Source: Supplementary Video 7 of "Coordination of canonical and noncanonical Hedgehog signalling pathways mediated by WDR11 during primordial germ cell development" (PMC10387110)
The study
The authors study how the protein WDR11 and Hedgehog signalling act in mouse primordial germ cells (PGCs, the precursors of eggs and sperm) and in the somatic cells around them, using mutant embryos, slice cultures and co-cultures.

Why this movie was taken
It is one of a set in which wild-type PGCs are filmed on feeder layers of different genotypes. Cells from dissociated genital ridges of E10.5 StellaGFP+/+ mouse embryos were plated on NIH3T3/Cas9 mouse fibroblasts, treated with mitomycin C so that they do not divide. Here the feeder has a knockout of Ift88, a well-established ciliary gene, used as a control for defective cilia. Green is GFP driven by the Stella promoter, which marks PGCs; the grey background looks like transmitted light and shows unlabelled cells. Single panel, laser scanning confocal. Frames are stated to be 15 min apart; there are 63 frames, but the paper gives both 10 h and 16 h for the length. No clock or scale bar is visible.

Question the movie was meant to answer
How do individual GFP-positive PGCs move over time on this feeder layer?

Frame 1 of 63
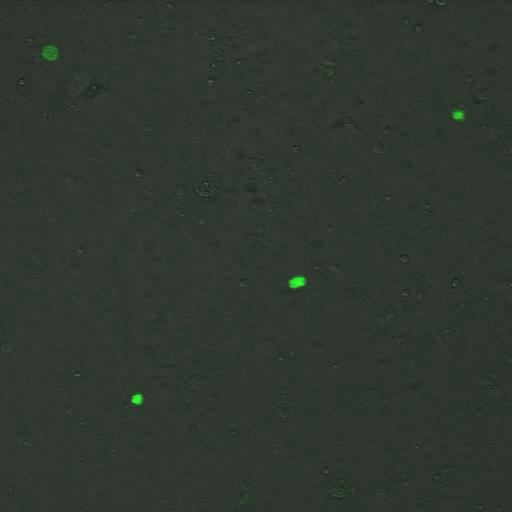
This co-culture pairs wild-type primordial germ cells with fibroblasts that should be unable to build normal primary cilia. At E10.5, mouse PGCs are finishing their journey from the hindgut into the genital ridges, and work in embryos shows that they crawl actively, relying on somatic cues such as KIT ligand and CXCL12. Ift88 encodes a component of intraflagellar transport, which carries material along the growing cilium; without it, NIH3T3 cells should lose normal cilium-dependent Hedgehog signalling. Since the PGCs are wild type, the experiment asks whether the defective neighbours alter their movement, although that needs comparison with the other feeders.

Four clearly Stella-GFP-positive cells lie far apart, so each should move largely without contact with another PGC. Three are compact and strongly labelled. The central one is elongated, which could mean polarisation for crawling, or two touching cells or a late division. The fourth, in the upper corner, is larger, rounder and dimmer, perhaps a less healthy PGC or one with lower reporter expression. No long protrusions are evident, and one frame cannot establish motility. The fibroblasts are probably spread too thinly to give clear outlines; the small unlabelled round bodies may be loose somatic cells or debris.

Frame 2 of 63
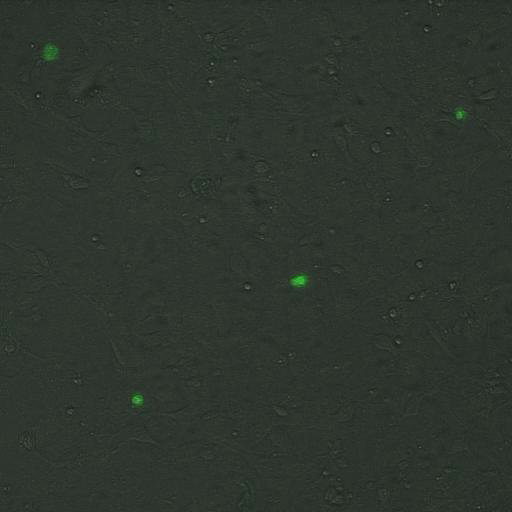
The PGCs have hardly travelled in this first interval, and they are probably already attached to the feeder layer. The lower-left and upper-left cells stay in place, and the central and right-hand cells shift by only a small fraction of a cell diameter, too little to call crawling. Several small unlabelled round bodies move more than a PGC diameter, as loose cells or debris would, so drifting fluid does not seem to carry the PGCs along.

The central PGC keeps its elongated form with a slightly changed outline, and has not separated into two cells. GFP looks weaker and patchier in the three brighter PGCs, but GFP is a stable protein, so Stella promoter shutdown could not explain this within 15 minutes; a focus change is likelier, since fibroblast outlines sharpen at the same time. That corrects the earlier note: the feeder cells, now seen as thin, spread and spindle-shaped, were hidden largely by focus.

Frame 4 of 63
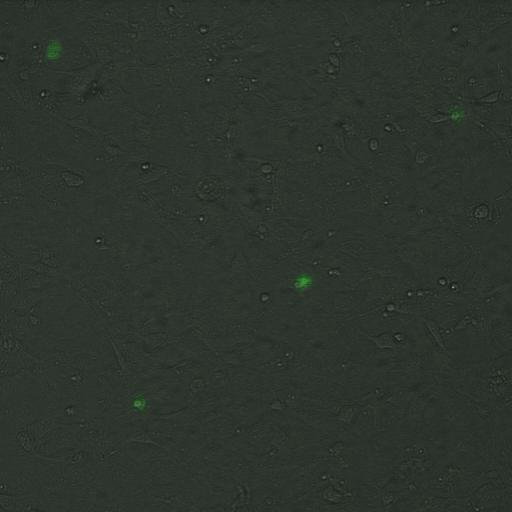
The PGCs seem to be inching over the feeder independently rather than migrating far. Over this half hour each shifts by roughly a quarter to a third of its own diameter, the right-hand cell one way and the central cell the other, while nearby fibroblast landmarks stay nearly fixed. The differing directions argue against stage drift, but steps this small could reflect shape change or passive rocking as much as crawling. An unlabelled round body beside the central PGC moves several times farther, probably a loose or weakly attached cell.

The central PGC has become more irregular, with a small dim rounded area at its edge. This could be a bleb, which motile germ cells of other species use to crawl, or an adjoining unlabelled body. The right-hand PGC lies against the tip of a spindle-shaped cell, a possible site of adhesion. Stella-GFP looks dimmer in all four cells while the fibroblasts sharpen, again fitting a focus change, although bleaching may contribute.

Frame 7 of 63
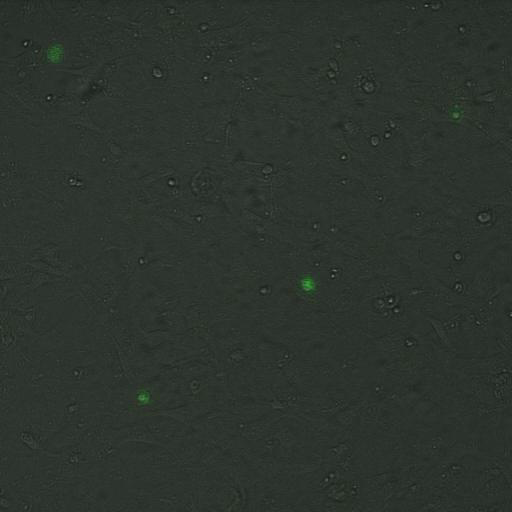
The lower-left PGC now gives the best sign of slow, active crawling: over 45 minutes it moves about half its diameter, in small successive steps that turn gradually rather than in one jump. The central PGC moves about a third of a diameter in a different direction, mostly in the middle of the interval, and the upper-left one drifts less. The right-hand PGC stays almost in place, although the spindle-shaped cell beside it is no longer clear. Fibroblast landmarks hold still, so these differences belong to the cells, perhaps reflecting unequal adhesion or traction on the feeder.

The central PGC has become compact, and the dim rounded area at its edge was gone within one frame. A transient bleb or a passing unlabelled body fits better than a dividing pair.

Several small unlabelled bodies travel farther than the PGCs and in differing directions; some may be motile somatic or blood-derived cells rather than loose debris, which corrects my earlier emphasis.

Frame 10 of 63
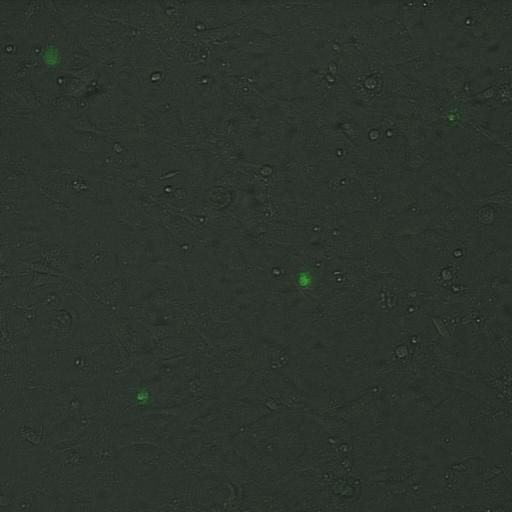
The PGCs keep shifting without going far, and the pattern looks intermittent. The lower-left cell, which gave the best sign of crawling, now holds its position over 45 minutes, so that earlier movement was at most a short bout and is weaker evidence for sustained migration. The central PGC moves about a third of its diameter, mostly after the first 15 minutes, but this takes it back almost to where it stood before its last shift, so the two bouts cancel. The upper-left one creeps away by about a quarter. Such back-and-forth movement could reflect weak, short-lived traction, though passive repositioning remains possible.

The right-hand PGC barely moves, and its Stella-GFP sits in a small core with faint, scattered signal around it. This may be focus, or early fragmentation of an unhealthy cell.

The feeder layer evidently permits faster movement: a large, round unlabelled cell travels more than a PGC diameter in successive steps. Near the right edge, another rounded cell turns into a wider, low-contrast disc, probably by flattening. A granular cell near the lower edge shows faint signal, perhaps autofluorescence.

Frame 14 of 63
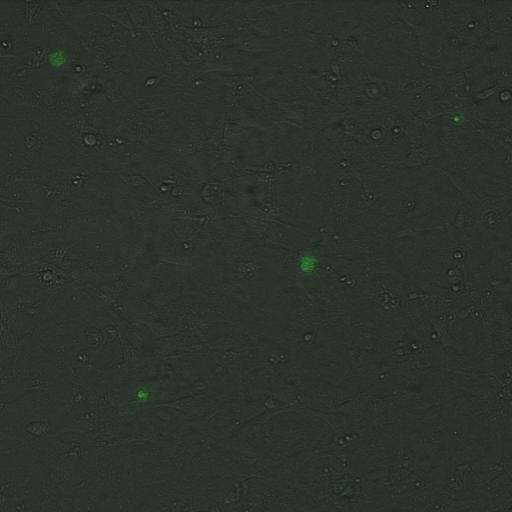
The central PGC now makes the strongest move seen so far, weakening the idea that these cells only reposition passively. It holds still for about 30 minutes, then travels nearly its own diameter in the next 30, elongating along the direction of travel midway before becoming compact again. That order fits a crawling cycle in which actomyosin extends the front and then pulls up the rear, although no distinct protrusion is resolved and nearby feeder landmarks stay put.

Just beforehand, a small unlabelled cell came up against this PGC, skirted it and left in roughly the opposite direction. Contact may have pushed or prompted the PGC, but one encounter cannot show cause.

The upper-left PGC creeps about a third of a diameter and the right-hand one less, while the lower-left cell stays in place. Motility therefore still comes in unsynchronised bouts. Stella-GFP in the right-hand PGC now forms a small core within a compact, rounded outline, making the earlier suggestion of fragmentation less likely than a focus effect, though its health remains uncertain.

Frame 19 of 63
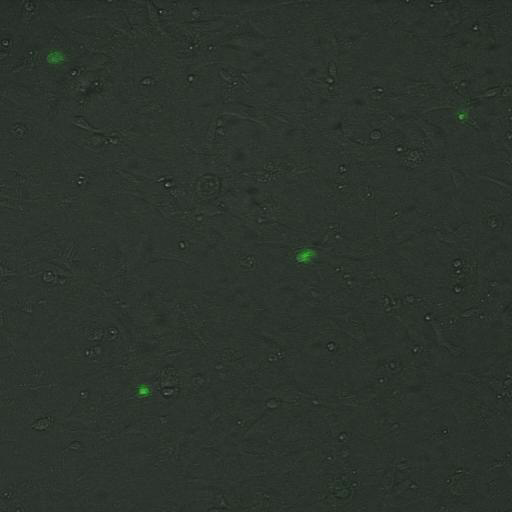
The central PGC finishes one short bout of travel and then seems to change axis rather than keep going. It advances about half its diameter over the first 30 minutes while compact, then elongates and nearly stalls. By the end its long axis is tilted across its earlier path and its body has shifted slightly back. That fits a cell that makes traction but has no stable front, so bouts add little net distance; repolarisation is a guess, since actin and protrusions are not resolved.

The right-hand PGC, the least mobile so far, creeps nearly half its small bright core's width in small steps, and faint signal now extends to one side, perhaps a protrusion or an overlapping cell. It looks less inert than I suggested.

The lower-left PGC barely moves even after a granular unlabelled cell appears beside it in the last 30 minutes, so a neighbour close by does not prompt quick movement here. This weakens the idea that contact triggers bouts. The upper-left PGC stays in place, with a slightly flatter outline.

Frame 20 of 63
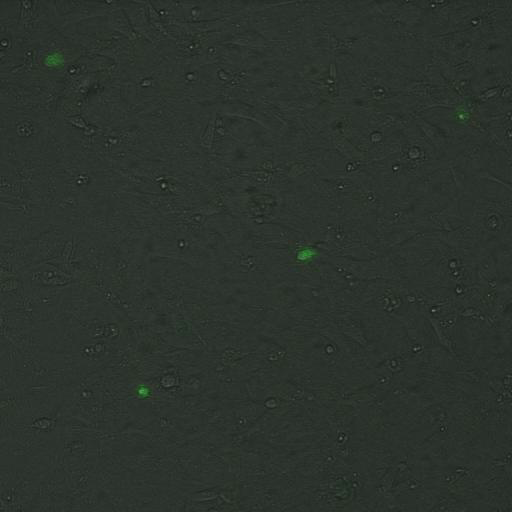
All four PGCs are in a quiet phase. The central cell keeps its tilted, elongated shape and stays in place, so its new axis has not yet led to travel, and the repolarisation I suggested gains no support. The lower-left and right-hand cells hold position too, while the upper-left cell shifts by only about a sixth of its diameter, too little to call a bout.

The unlabelled cells are livelier. The granular cell beside the lower-left PGC and the small body at its edge now appear as one compact, rounded cell. It could have contracted, overlapped the body or engulfed it, as a macrophage might, but one interval cannot tell. The PGC does not respond visibly, which again argues against proximity alone triggering movement. A large round cell also disappears from its place and a similar one appears about four PGC diameters away, nearer the central PGC. If they are the same cell, this feeder supports far faster movement than the PGCs show.

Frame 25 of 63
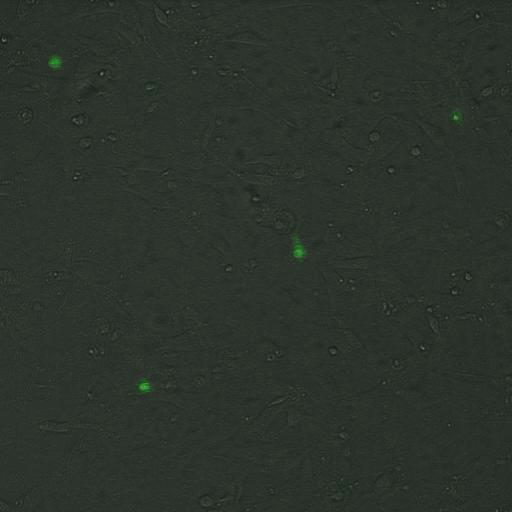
The central PGC now shows the first distinct protrusion of the movie, direct evidence that PGCs can still polarise on the Ift88-knockout feeder. It drops its tilted axis within 15 minutes and drifts less than half its diameter while rounded or slightly elongated. In the last interval it sends out a tapering, Stella-GFP-filled process about as long as its body. The body shifts slightly toward that side, so this is probably a new front driven by actin or pressure-driven cytoplasm flow, rather than a tail left behind. The process runs toward the edge of a large unlabelled cell that had been nearby for about an hour; it may offer adhesion or a guidance cue, but alignment alone cannot show that.

The upper-left PGC contracts without travelling: within the first 15 minutes its labelled area falls to about 60% and its Stella-GFP brightens, and it then stays compact. The other PGCs hardly change in brightness then, so focus alone is unlikely; it probably loosened a spread contact. The right-hand and lower-left PGCs creep by roughly a third of a diameter. The granular cell beside the latter flattens again, so its earlier compact shape is better explained by reversible rounding than by engulfment.

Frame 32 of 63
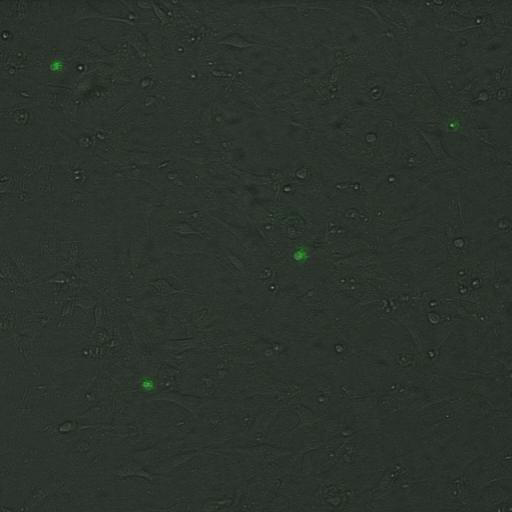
The central PGC can make protrusions but does not turn them into travel. It withdraws the long process within 15 minutes, puts out a shorter one on the same side, rounds up, then extends a broad Stella-GFP-filled lobe over about 30 minutes and pulls most of it back. Its body ends about a third of a diameter or less from where it began, so my reading of the first process as a probable new front now looks too strong; it behaved more like a failed front or exploratory extension. The later lobe forms on the side facing the large unlabelled neighbour but points obliquely past that cell's edge, so it neither supports nor excludes a guidance cue from it. Probably the protrusions fail to adhere firmly or actomyosin retracts them first, though fast blebbing could be missed between frames.

The right-hand PGC shifts about half a diameter, but unlabelled bodies on more than one side of it shift nearly as far in the same direction, so the feeder layer probably carries it and little of this is crawling. The other two PGCs shift by only about a quarter. No PGC clearly gains ground here, whether it protrudes or not.

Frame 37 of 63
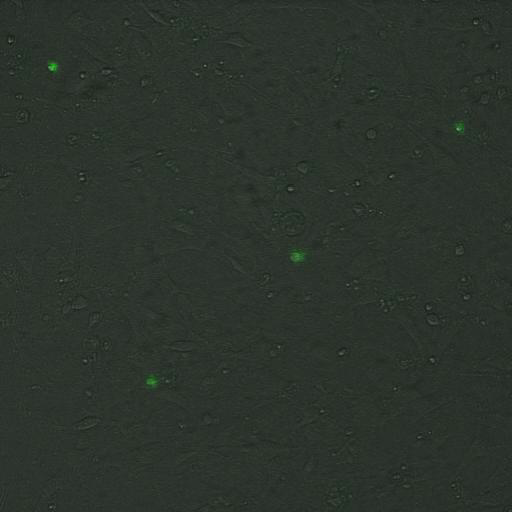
The central PGC again fails to turn polarisation into travel. It stretches to nearly twice its width within 15 minutes and tilts in the next. It then pulls back over the next 15 minutes, ending about a quarter of a diameter from its start, away from the side it had extended toward. Probably the front lacks a firm grip, so actomyosin contraction draws it back to an anchored rear.

The other three PGCs creep with different timing. The right-hand one moves about half a diameter, mostly in the first 45 minutes, then stalls. The lower-left one edges slightly less than that in small steps, toward its granular neighbour, and the upper-left one shifts about a quarter, mostly at the end.

An unlabelled cell below the lower-left PGC does what the central PGC does not: after 30 minutes as a rounded body with a long thin process, it elongates and advances more than a PGC diameter along that line. This feeder therefore still permits protrusion-led movement, at least in another cell type.

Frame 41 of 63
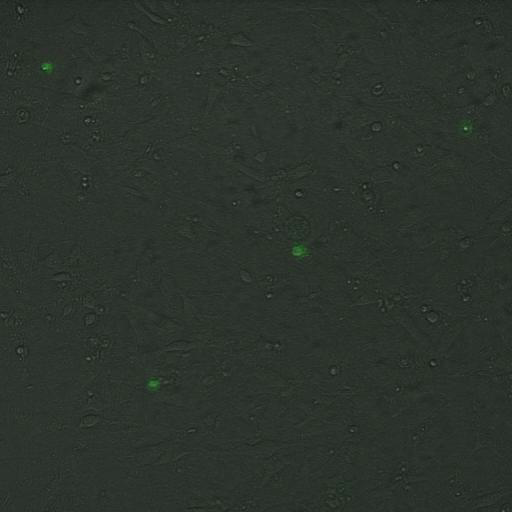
The central PGC's polarity still turns faster than it can carry the cell anywhere. The cell slides sideways by about a third to half its diameter over the first 30 minutes, pauses while elongated along that path, then in the last interval goes back most of the way and also moves toward the large unlabelled cell. It ends nearly against that neighbour, which has itself edged closer. This reopens the possibility that the large cell attracts or holds it, but such a late approach by both cells could be chance.

The right-hand PGC, the least mobile early on, resumes creeping in small steps with a consistent heading, covering about half a diameter. Its steady course makes passive rocking less likely and suggests weak but persistent traction. The upper-left PGC covers a similar distance, fastest at first, and the lower-left one shifts about a quarter. With several landmarks nearly fixed, each cell seems to be moving independently.

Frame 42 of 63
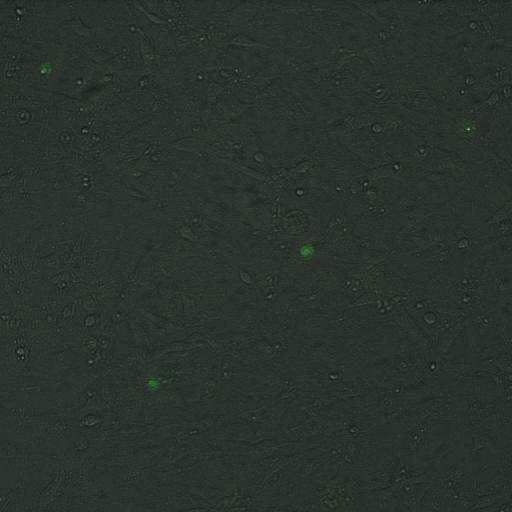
The central PGC breaks off its close approach to the large unlabelled cell within 15 minutes, so that neighbour neither holds it firmly nor draws it in steadily. The PGC rounds up and shifts about half its diameter sideways, while the large cell edges the other way and loses its smooth, round outline; a clear gap opens between them. This weakens the attraction or tethering I reopened in the last note. Most likely the PGC released a weak adhesion and rounded under cortical actomyosin tension, although a push or withdrawal by the neighbour could have contributed. No GFP-filled strand links the two cells.

The right-hand and upper-left PGCs each shift by only about a fifth of a diameter, and the lower-left one stays in place beside its granular neighbour. With nearby feeder landmarks almost fixed, the central cell's move is its own, another short bout whose persistence cannot be judged from one interval.

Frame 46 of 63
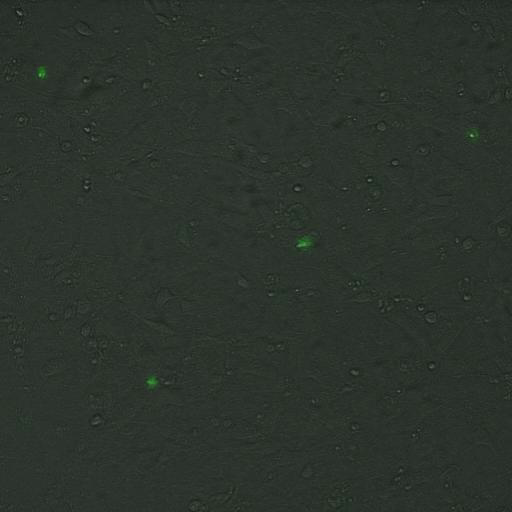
The central PGC reverses course within 15 minutes, so the last note made its separation from the large unlabelled cell look more final than it was. It moves about two thirds of its diameter back toward that neighbour while compact, nearly closing the gap, then holds for 15 minutes. Over the next 30 minutes it slides sideways by up to half a diameter, elongates and ends with a tapered side, without extending toward the neighbour. Repeated approach and departure fits a cell with short-lived polarity that explores locally, perhaps with weak adhesion to this neighbour, rather than steady attraction.

The right-hand PGC again adds about half a diameter in small steps, supporting slow but persistent crawling. The upper-left PGC edges about a third and narrows, mostly in the second half of the interval; the lower-left one stays almost still beside its granular neighbour. Stella-GFP looks sharper in several PGCs at once, more likely focus than increased expression.

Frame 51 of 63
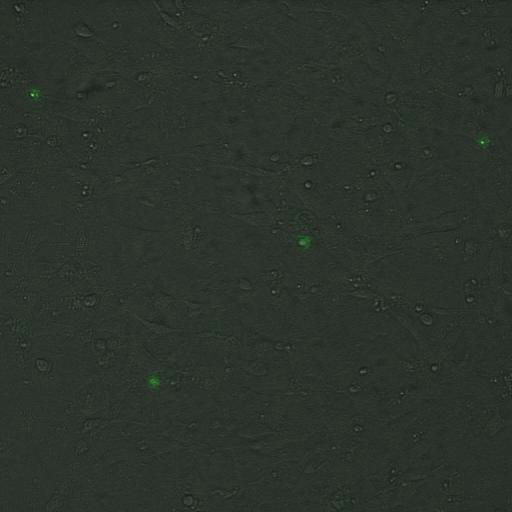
The upper-left PGC now makes a run about as fast as the central PGC's early bout, so a second wild-type cell can crawl more than one body length on the Ift88-knockout feeder. After smaller shifts for 45 minutes, about half a diameter in all, it accelerates, covering about two thirds of its diameter in each of the last two intervals and nearly two diameters overall. Several nearby unlabelled cells shift the same way by between a quarter and nearly one diameter, so drift of the layer contributes. They cover only a small part of its distance during the fast half hour, so most of the run is its own. The PGC moves while compact, without a resolved protrusion, probably because polarised actomyosin has found traction; a small bleb could escape notice.

The right-hand PGC keeps its heading, creeping most of a diameter while nearby landmarks hardly move. The central PGC loses its tapered side and stays close to the large unlabelled cell, consistent with quiescence or weak adhesion. The lower-left PGC holds still. Motility therefore varies widely among PGCs sharing one feeder genotype.

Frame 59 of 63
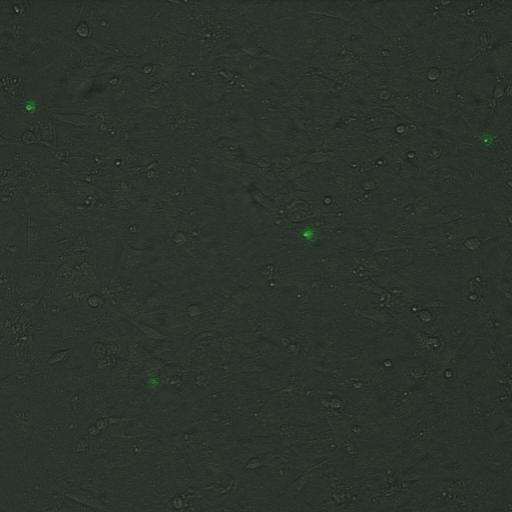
The upper-left PGC's fast run fades, so feeder contact alone does not sustain persistent crawling. It continues for about another diameter, half of that in the first 15 minutes, then turns sideways, covers nearly another diameter over the next hour and stops. It stays compact, as expected if a weakly fixed front swings round, although shifts in nearby bodies could contribute.

The right-hand PGC creeps less than half a diameter and then doubles back; my earlier "persistent" heading was thus only a longer bout. The central PGC moves steadily by about half a diameter, but the large unlabelled cell and several adjacent small bodies shift similarly, so the feeder probably carries it, at least partly.

The lower-left PGC holds its place while its Stella-GFP fades, mainly in the last 45 minutes. The central cell brightens meanwhile, so shared bleaching is unlikely; the lower-left cell may be flattening, leaving focus, or losing cytoplasmic GFP as its health declines.

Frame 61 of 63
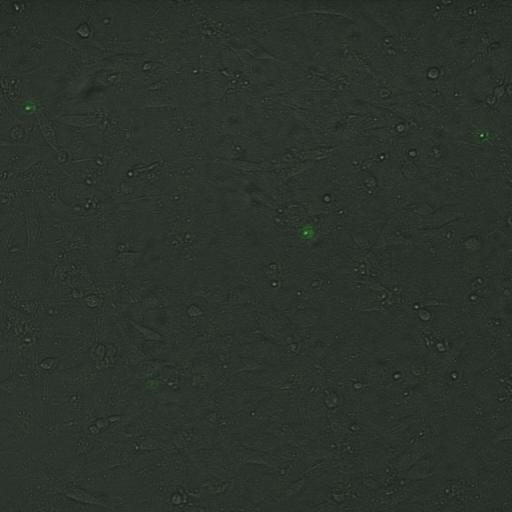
The PGCs are mostly in another quiet phase, with only the right-hand cell clearly repositioning. It moves about a third to half of its diameter while nearby bodies shift less, and its path turns between the two intervals, which again suggests weak traction without a stable front. The central PGC's tiny shift is matched by a round body close by, so little of it need be crawling. The upper-left PGC stays stopped after its run, now at the tip of a clearly outlined spindle-shaped cell; that contact could hold it, but no adhesion is resolved.

The lower-left PGC's Stella-GFP almost disappears, mainly in the last 15 minutes. The other three also dim then, as the fibroblasts sharpen, so this latest loss is partly a focus effect and adds little evidence of failing health. An unlabelled cell above and to the side of it moves about a PGC diameter in the first 15 minutes and then stops, showing that this feeder still permits faster movement.

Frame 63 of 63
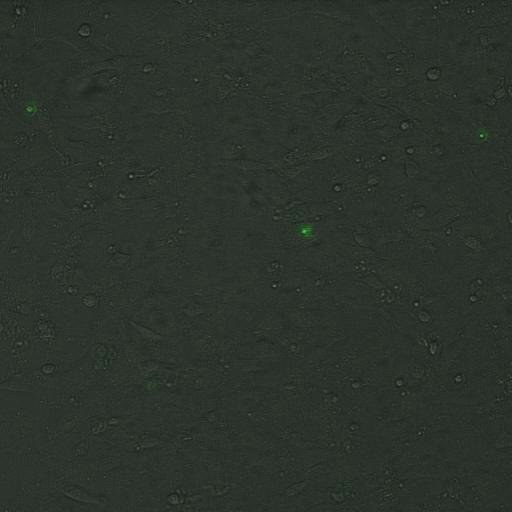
The PGCs end the movie in a quiet phase: the central, right-hand and upper-left cells each shift by no more than about a quarter of a diameter over 30 minutes. The upper-left PGC stays stopped even though the spindle-shaped cell beside it loses its clear outline, so that contact gains no support as an anchor. The feeder still permits quicker movement, as a small unlabelled cell near the central PGC travels roughly a PGC diameter, mostly in the first 15 minutes.

Stella-GFP stays very faint in the lower-left PGC. The central PGC brightens again and the right-hand one partly recovers, but the upper-left one does not, so the focal plane probably suits the cells unequally and the lack of recovery alone cannot separate focus from lost cytoplasmic GFP. The lower-left cell had already faded before the shared dimming, so flattening or declining health remains possible. Several granular unlabelled cells now show faint signal too, probably autofluorescence.

Overall, these wild-type PGCs can polarise and crawl on Ift88-knockout fibroblasts, in short, unsynchronised, poorly directed bouts. Whether the missing cilia cause that pattern requires the control feeders.

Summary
Four wild-type PGCs are followed on Ift88-knockout fibroblasts, which should lack normal cilium-dependent Hedgehog signalling. Other work reports that mouse PGCs are themselves naturally unciliated and that Hedgehog raises their motility without giving direction (PMC7181751), so the feeder would act on them indirectly. The PGCs probably move by actomyosin-driven polarisation and adhesion to the feeder, though neither was labelled. Times assume 15-min frames, which give 15.5 h and so fit the stated 16 h better than 10 h.

Over the first 2 h, each PGC made small shifts, some of which cancelled out. By about 3.25 h, the central PGC elongated and travelled nearly its own diameter, then continued for about half a diameter. It extended a long process at 6 h and a lobe by 7.5 h, but withdrew each with little advance. The upper-left PGC contracted at 5 h, crept from about 9 h, ran fastest from about 11.75 h, then turned and stopped by 14.5 h. The right-hand PGC moved mainly in the second half. The lower-left PGC crept little and lost most of its Stella-GFP near the end.

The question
The movie answers this partly. The PGCs move individually, in slow, unsynchronised bouts separated by pauses. By the end, the upper-left PGC lies between four and five diameters from its start, the central one nearly four, the right-hand one a little over two, and the lower-left one one and a half to two. Frames 10–16 and 46–53 show the clearest bouts; frames 20–37 show polarisation with little progress. Headings differ between cells, and the upper-left and right-hand cells change course. Local feeder drift explains most of the right-hand cell's shift in frames 25–32 and the central cell's in frames 51–59, and a smaller part of the upper-left run. In the paper's wild-type-feeder movie, three PGCs end only about half to three diameters from their starts, so this field does not look less motile than that one. With three or four cells in one field each, no scale bar, and focus changes, neither an Ift88 effect nor its absence can be inferred.

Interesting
First, the central PGC's protrusions are poorly coupled to advance (frames 20–37). Its fronts may grip weakly or be retracted early. In embryos, mouse PGCs extend dynamic, actin-rich protrusions from a mostly rounded body (PMC12998503), so the shapes themselves are not abnormal. I am confident of the shape changes, not the cause. Membrane and F-actin reporters, imaged every few seconds to minutes, with traction measurements on control and knockout feeders, would test this.

Second, the upper-left PGC is broad and dim until frame 20, becomes compact and brighter within 15 minutes while the others hardly change, and starts to travel only after frame 36. Loss of spread contact may permit motility, but the delay is about 4 h and this is one cell; confidence is low. Z-stacks with an adhesion marker across many PGCs would test it.

Third, no PGC visibly divides, although mouse PGCs proliferate at this stage in embryos, and the lower-left one fades late. One PGC on the wild-type feeder and two on the Wdr11-knockout feeder also fade, so such loss is not specific to the Ift88 knockout. Culture may slow their cycle or compromise survival, and focus contributes. I am fairly sure no labelled daughter pairs persist, but unsure why. A FUCCI reporter and viability dye, compared with wild-type feeders and feeder-free culture, could separate arrest, death and reporter loss.

